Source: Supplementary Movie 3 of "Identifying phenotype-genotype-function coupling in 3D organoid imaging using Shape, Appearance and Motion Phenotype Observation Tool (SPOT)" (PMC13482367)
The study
The authors build software that detects, outlines and tracks organoids in time-lapse films and measures their shape, appearance and motion, to compare genotypes and treatments.

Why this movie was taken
It shows one example culture per genotype of mouse proximal colon organoids in Matrigel droplets, grown 72 h before filming. Fluorescent proteins label the organoids; display colours are artificial. Top, left to right: APCmin/+ (mCherry, red), KRASG12D/+:p53null (EYFP, purple), p53null (mBanana, green). Bottom: KRASG12D/+ (EYFP, blue), p53R172H/R172H (mBanana, yellow). Each frame is a 2D maximum projection of a confocal stack (35 planes, 35 µm apart), taken every 2 h. The films are shown as registered input, then with bounding boxes and tracks, then with final outlines; white dots mark current organoid centroids. Clocks run from 0 to 110 h; the KRASG12D/+ clock reads 68 h at the end. Scale bar 200 µm (drawn in the APCmin/+ panel only).

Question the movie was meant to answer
How do size, shape, appearance and movement of organoids change over time in each genotype, and how well does the software detect, track and outline them?

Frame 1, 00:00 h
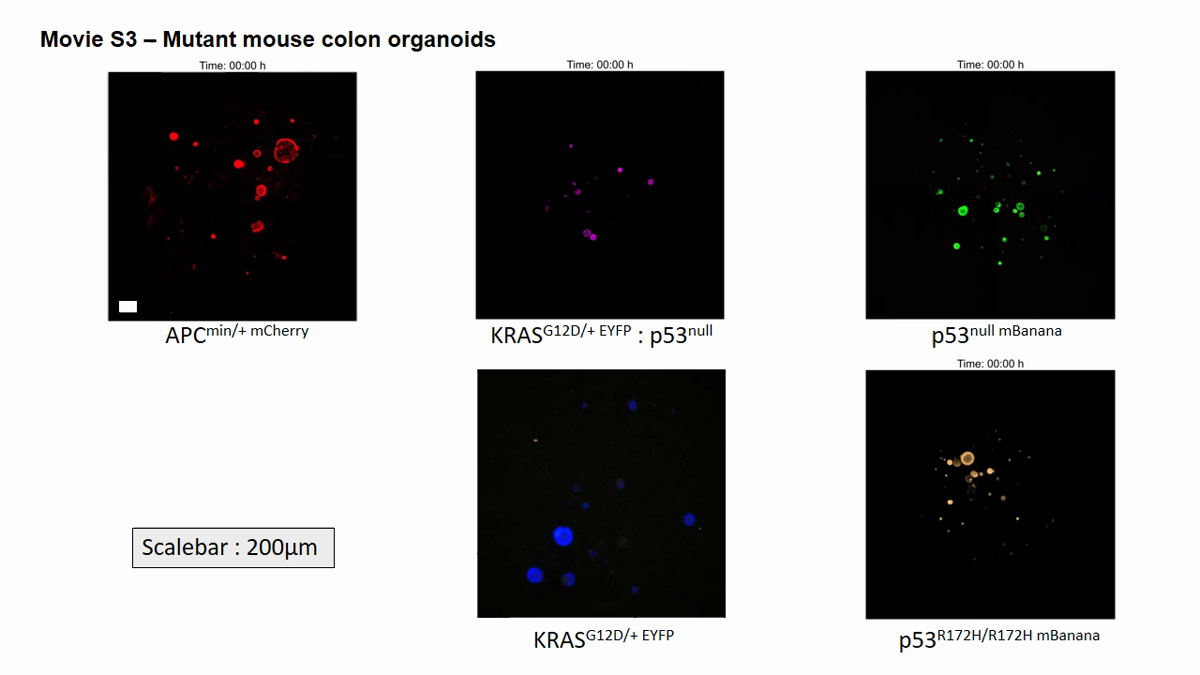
Each round body is a colon organoid: a closed epithelial shell grown from crypt stem and progenitor cells, held in Matrigel that stands in for basement membrane. In such cultures, cells normally divide within the wall while polarised epithelium moves ions and water inward, so an organoid enlarges both by adding cells and by inflating its lumen. Wnt signalling sustains the stem cells, and differentiation gives rise to buds. The mutations press on different controls: Apc restrains Wnt signalling, KRAS-G12D drives growth signalling through MAPK, and p53 loss or the R172H mutant weakens arrest and death after damage. The film asks how each changes growth, shape and movement.

At 72 h after plating, all five cultures are mostly small and rounded, with no clear buds, although one lower APCmin/+ organoid is already angular and a faint one at the edge is irregular. Sizes already vary widely within a genotype, probably reflecting different starting fragments. The largest APCmin/+ organoid, roughly 280 µm across, shows mCherry in a rim around a dim centre, which fits a single-layered cyst; some p53-null and p53-R172H organoids are also ring-like. KRAS-G12D/+ organoids look more evenly filled with EYFP, though projection can hide a lumen. KRAS-G12D/+:p53-null organoids are few and small. Growth and motion cannot be judged yet.

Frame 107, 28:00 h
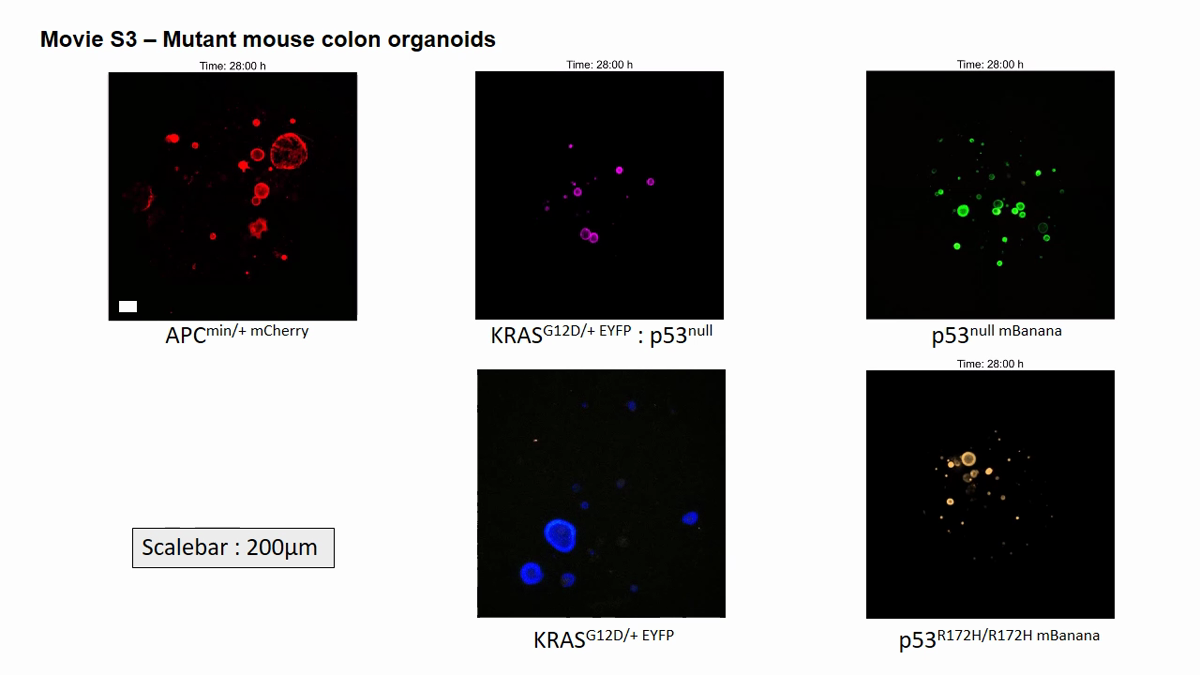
Lumens are opening and inflating in several genotypes. The largest APCmin/+ cyst widens about 1.5-fold and stays a thin mCherry shell around a dim interior. Its wall area therefore roughly doubles and its enclosed volume more than triples. Division and cell stretching probably both supply wall while fluid pumped inward expands the lumen; the film cannot separate them. Smaller APCmin/+ neighbours also become rings. The angular lower organoid instead pushes out a pointed protrusion by 8 h and keeps enlarging with an uneven outline. A pointed tip fits cells reaching into the matrix better than a rounded bud, though this is a guess.

The largest KRAS-G12D/+ organoid resolves a bright EYFP rim around a dimmer core as it widens about 1.6-fold and turns oval, so it is probably hollow or hollowing rather than filled, as it first looked. That culture plays more slowly here and has reached only about 18 h. Its uneven outline suggests local differences in growth or wall stiffness. The touching KRAS-G12D/+:p53-null pair swells into two distinct rings without fusing.

Most p53-null and p53-R172H organoids change little, but some central p53-null rings widen roughly 1.4–1.6-fold and one isolated p53-R172H ring also grows, so slow expansion is not universal without p53.

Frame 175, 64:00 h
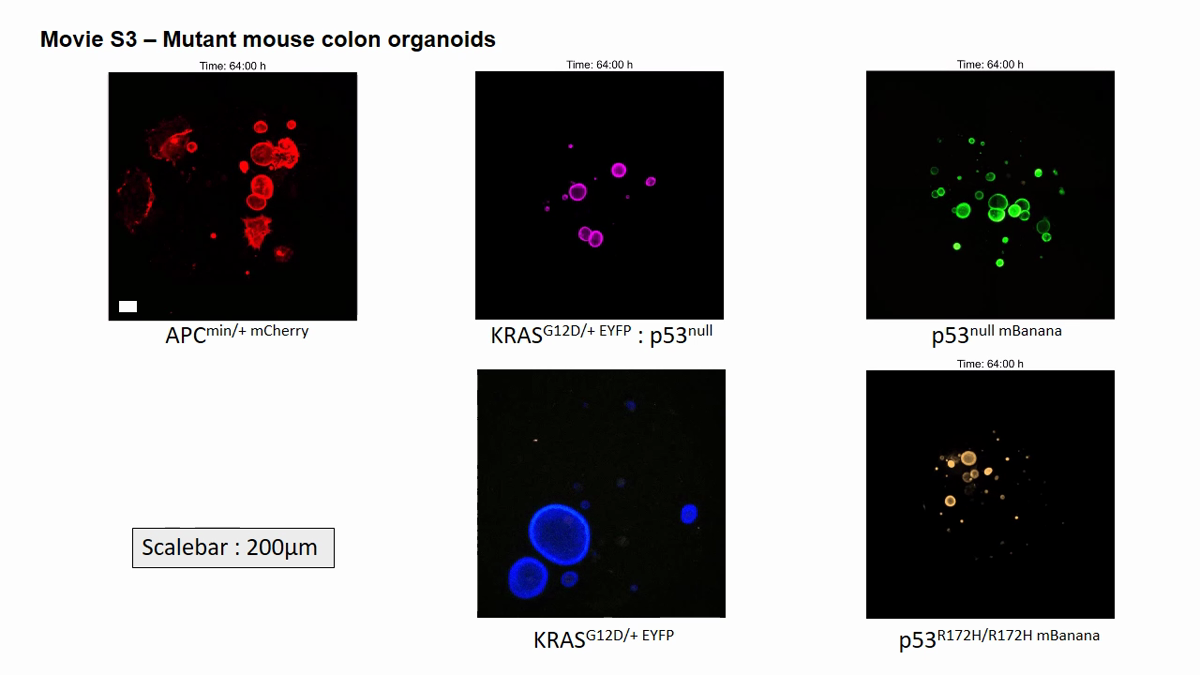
Two ways of growing now separate: sustained lumen inflation, and loss of the closed cyst shape. The largest KRAS-G12D/+ organoid nearly doubles in diameter, and its once uneven outline smooths into a taut oval with a thin EYFP rim. This supports a hollow lumen under pressure, with division probably adding wall as fluid accumulates. Its large neighbour widens about 1.75-fold too, but the smallest barely change, so genotype alone does not set growth rate. In this slower replay that culture has reached only about 40 h.

The largest APCmin/+ cyst inflates until about 36–38 h, then loses roughly a quarter of its projected area by 44 h and crumples into a brighter mass, as if its wall leaked or ruptured and folded; the cause is not visible. The upper-left and left-edge APCmin/+ organoids become ragged, flattened-looking patches, and a small lower one begins to. They are probably spreading as sheets, perhaps on the dish surface. The angular lower organoid behaves differently, enlarging as a bright, spiky-edged mass without flattening.

KRAS-G12D/+:p53-null cysts keep inflating, and the touching pair remains separate. Several p53-null organoids also expand into clear rings, the central ones nearly doubling; one isolated p53-R172H ring widens about 1.5-fold while its neighbours mostly lag.

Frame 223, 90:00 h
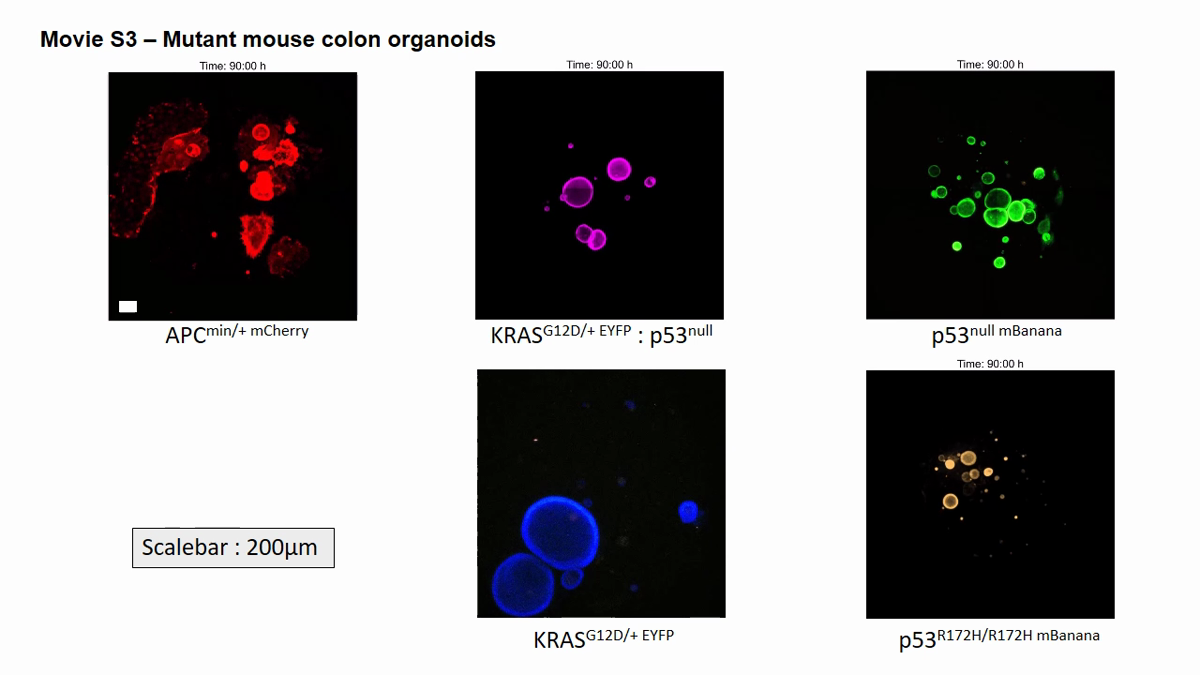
APCmin/+ epithelium is now turning from closed cysts into open, spreading sheets. The two ragged patches widen steadily and join into one continuous field with a bright, lobed mCherry edge, and the small lower organoid thins into a speckled patch. Advance in several directions with a loosened, granular interior fits cells crawling over a surface, probably the dish, which strengthens the spreading reading. In the central column three inflated rings become compact bright masses one after another, at about 66–72, 72–76 and 82–88 h, so each probably loses luminal pressure and folds on its own. Dim mCherry skirts then appear around the folded masses from about 82 h, and small separate bodies start to scatter beyond the old collapsed cyst.

KRAS-G12D/+:p53-null walls mostly hold: the two separate cysts widen roughly 1.6–1.7-fold. One of the touching pair swells until 86 h, then abruptly shrinks and brightens by 88 h, probably deflating. Central p53-null cysts also inflate and press together with a flattened boundary, without visible fusion. One isolated p53-R172H ring widens about 1.4-fold; the others change little.

The second KRAS-G12D/+ cyst catches up, swelling about 1.5-fold against its neighbour and crowding a small organoid beside them. In this slower replay the step covers about 40–56 h for that culture.

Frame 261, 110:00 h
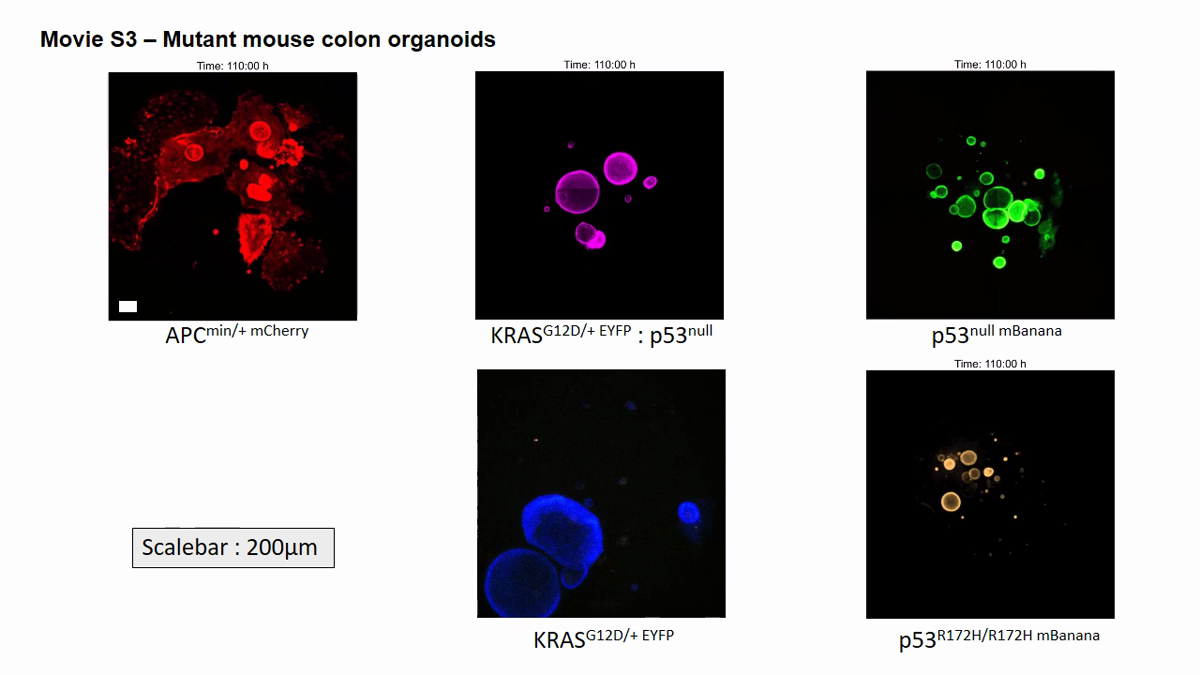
APCmin/+ epithelium now spreads as a collective. The left sheet and a thin skirt from the central column advance toward each other, meet at about 96–98 h, and then broaden into one continuous bridge. They close a roughly 300 µm gap within about 8 h, too fast for division alone, so cell migration and flattening probably drive it. Dense central masses also gain dim mCherry skirts, while compact rings persist within the sheet, so closed and spread states coexist. Beyond the long-collapsed cyst, small dim bodies scatter outward into an expanding, broken field. They are probably cells or small clusters leaving it, so this tissue disperses rather than advancing as one sheet.

The largest KRAS-G12D/+ cyst, taut until late, dents and folds into a thick, uneven EYFP rim between about 62 and 68 h of its own clock, while its width hardly falls. It has probably lost some luminal pressure through a leak, or contracted. Its thickest folds lie away from its still-swelling neighbour, which makes compression less likely. A small isolated KRAS-G12D/+ organoid keeps a compact core while a dim EYFP fan widens beside it, probably cells spreading out.

The two separate KRAS-G12D/+:p53-null cysts widen about 1.4-fold, and one of the touching pair stays shrunken and brightens further. A p53-null edge cluster spreads into a dim patch and one central ring crumples. One isolated p53-R172H ring widens about 1.3-fold; most others change little.

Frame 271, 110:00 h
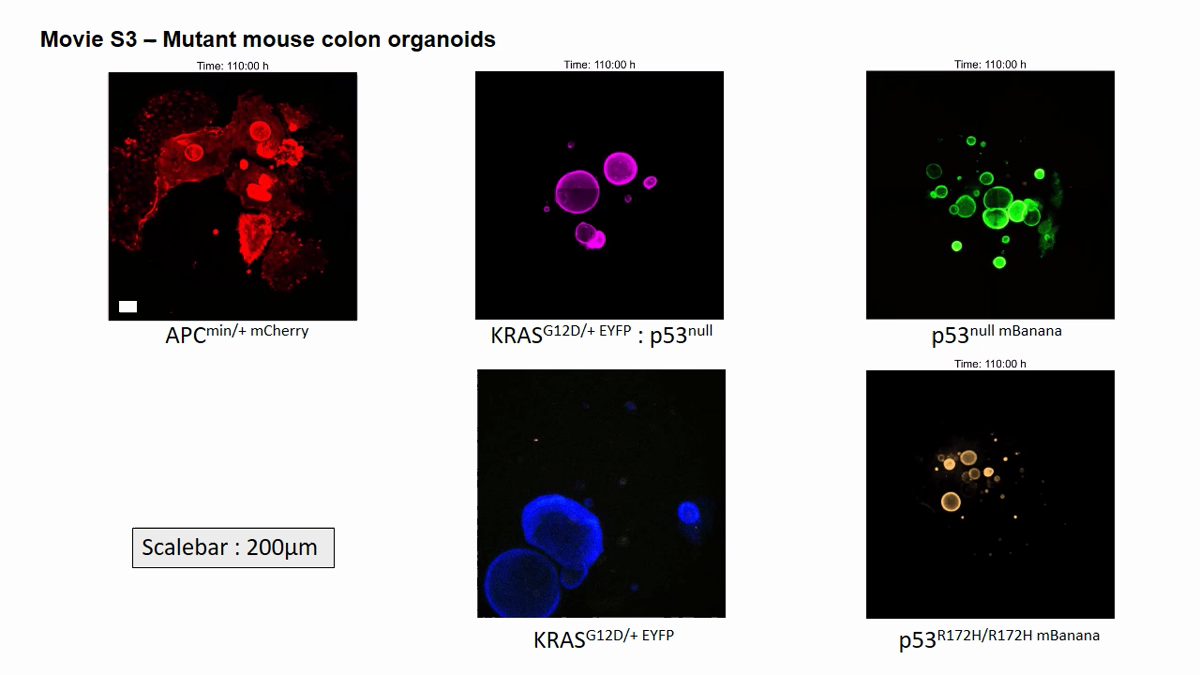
The organoids do not visibly change here, because the clock stays at 110 h and the movie is holding its last time point. This stillness is therefore not evidence that growth, spreading or lumen pumping has stopped.

The held endpoint shows how differently the same kind of epithelium can end up. APCmin/+ cells lie in broad, dim mCherry sheets with compact rings and folded masses still among them, while the two separate KRAS-G12D/+:p53-null cysts keep smooth, round EYFP walls, as expected if their lumens remain sealed and pressurised. In KRAS-G12D/+, a folded organoid lies against a round, inflated one, so losing cyst shape probably depends on each organoid's own wall and surroundings as well as its genotype. With one example culture per genotype, these contrasts suggest mutation effects but cannot establish them.

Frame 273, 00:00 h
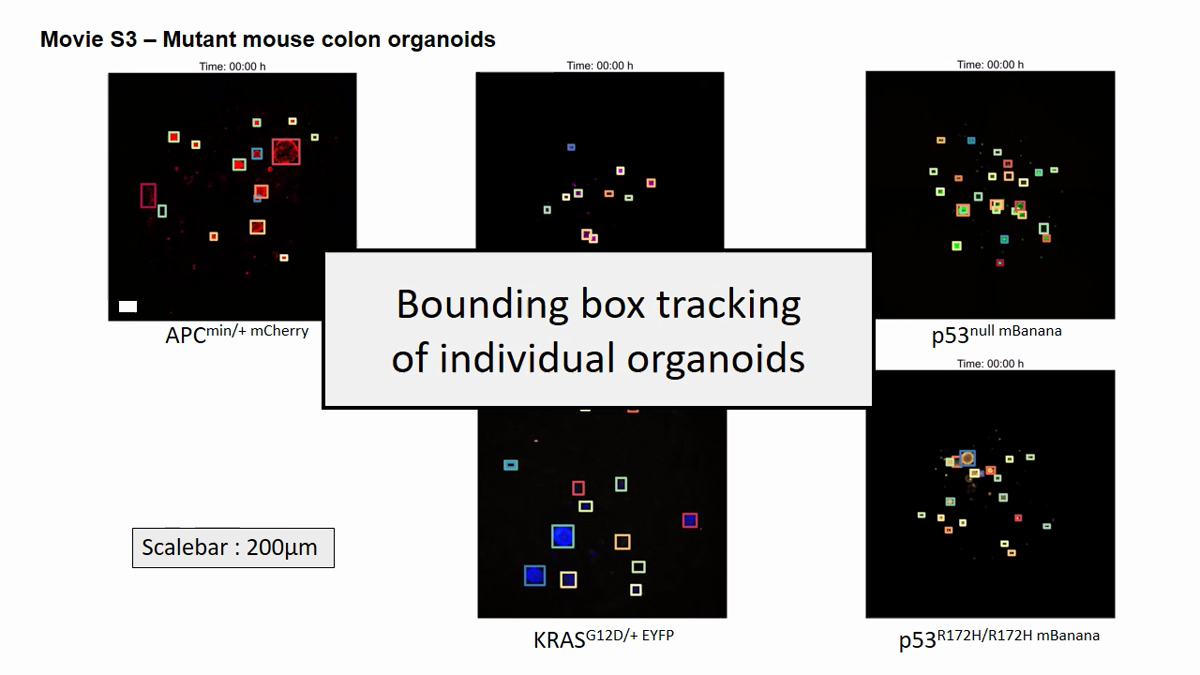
The organoids have not shrunk or reversed: the clock has returned to 00:00 h and the same cultures replay with tracking boxes. Seeing start beside endpoint shows that size at plating plus 72 h poorly predicts later growth. The two dominant KRAS-G12D/+:p53-null cysts begin about as small as their neighbours, yet the larger ends at least fivefold wider, while several others stay tiny. Cells probably differ from organoid to organoid in stem-cell content, lumen sealing or fluid transport.

The two large KRAS-G12D/+ organoids start as separate bodies with a clear gap and end roughly fourfold or more wider. The larger keeps almost the same centre, while the second shifts outward by less than its own starting diameter. They therefore met mainly by expanding, not migrating, as expected for cysts held in Matrigel. The small organoid later crowded beside them was already nearby.

Some boxes enclose almost no EYFP, so they may mark dim organoids, fragments or debris; box counts alone do not measure living organoids.

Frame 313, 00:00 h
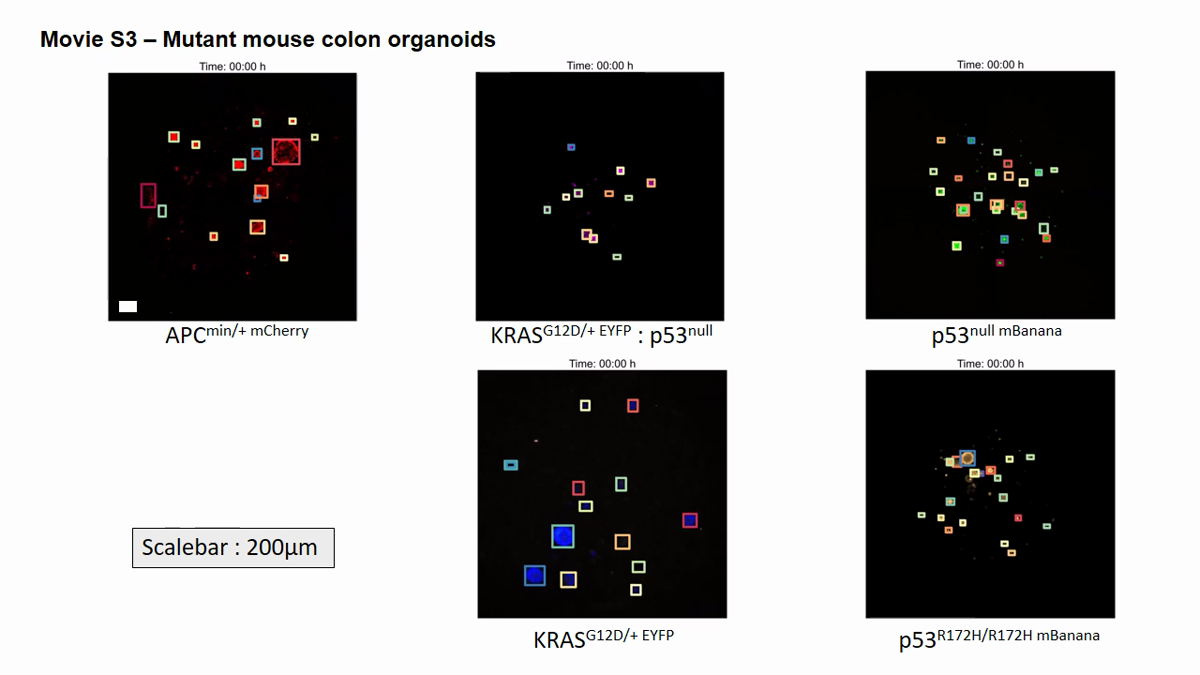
The organoids do not change here: every clock stays at 00:00 h, so this is still the common baseline, 72 h after plating, and says nothing about growth or movement. The full starting set of KRAS-G12D/+:p53-null and KRAS-G12D/+ organoids is now in view, adding one tiny body to the former and two small, dim ones to the latter.

The touching KRAS-G12D/+:p53-null pair already carries two adjoining boxes, each around its own EYFP body. This fits two neighbouring epithelia that began close together rather than one organoid that later divided or budded, although a projection cannot rule out a connection at another depth. In the APCmin/+ culture, an elongated box near the left edge holds only faint mCherry. It could be thin or weakly labelled epithelium, or debris; whether it contributes to the later spreading sheet can be judged only as the replay advances.

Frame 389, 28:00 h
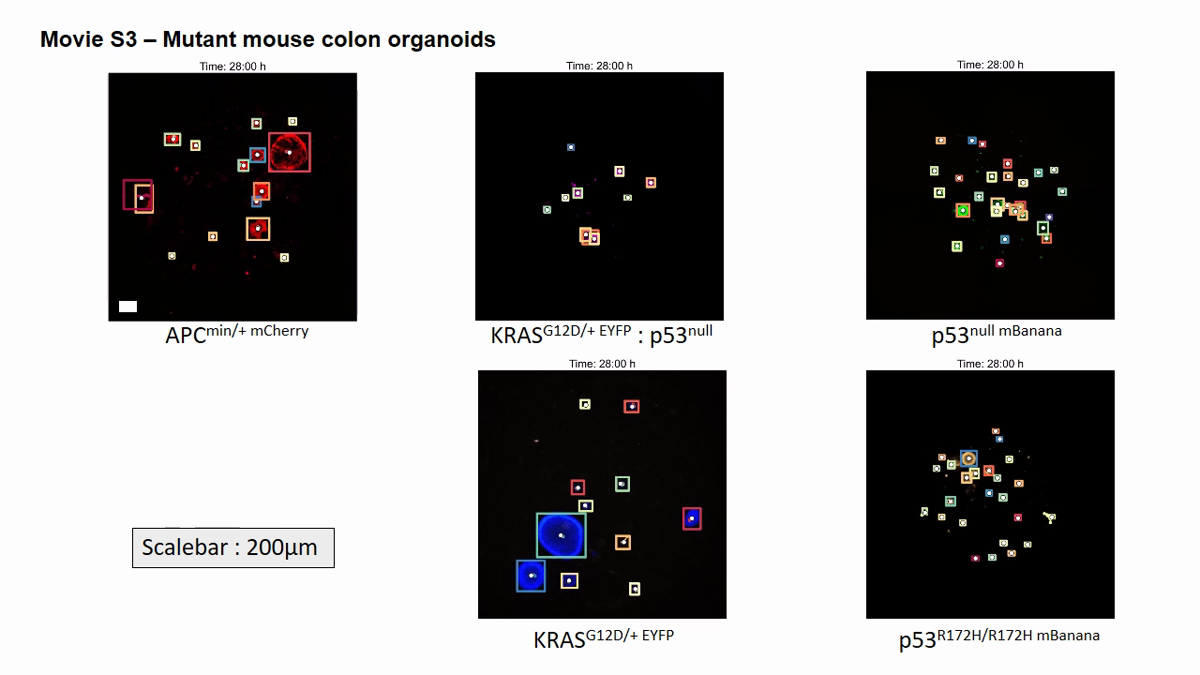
KRAS-G12D/+ epithelium inflates around an almost fixed centre. The largest organoid slightly more than doubles in width, slowly over the first 8 h and faster after about 16 h, while its centroid barely moves, supporting expansion in place rather than migration through Matrigel. If it is roughly spherical, its wall area grows about fivefold. Division alone would need more than two rounds in every wall cell within 28 h, so cell stretching by lumen pressure probably helps. Its large neighbour widens about 1.7-fold over the same time, so both lumens are already filling.

The faint APCmin/+ body at the left edge broadens progressively, roughly 1.5-fold and mainly outward, while its bright inner margin stays put. That favours thin, spreading epithelium over debris, with spreading already under way in the first day. Meanwhile the largest APCmin/+ cyst inflates about 1.5-fold.

Most p53-null and p53-R172H organoids stay put, although some central p53-null rings and one isolated p53-R172H ring widen visibly. Two peripheral p53-R172H tracks jump about, but could reflect drifting fragments or mistaken links. Some dim KRAS-G12D/+ boxes disappear, which does not establish organoid death.

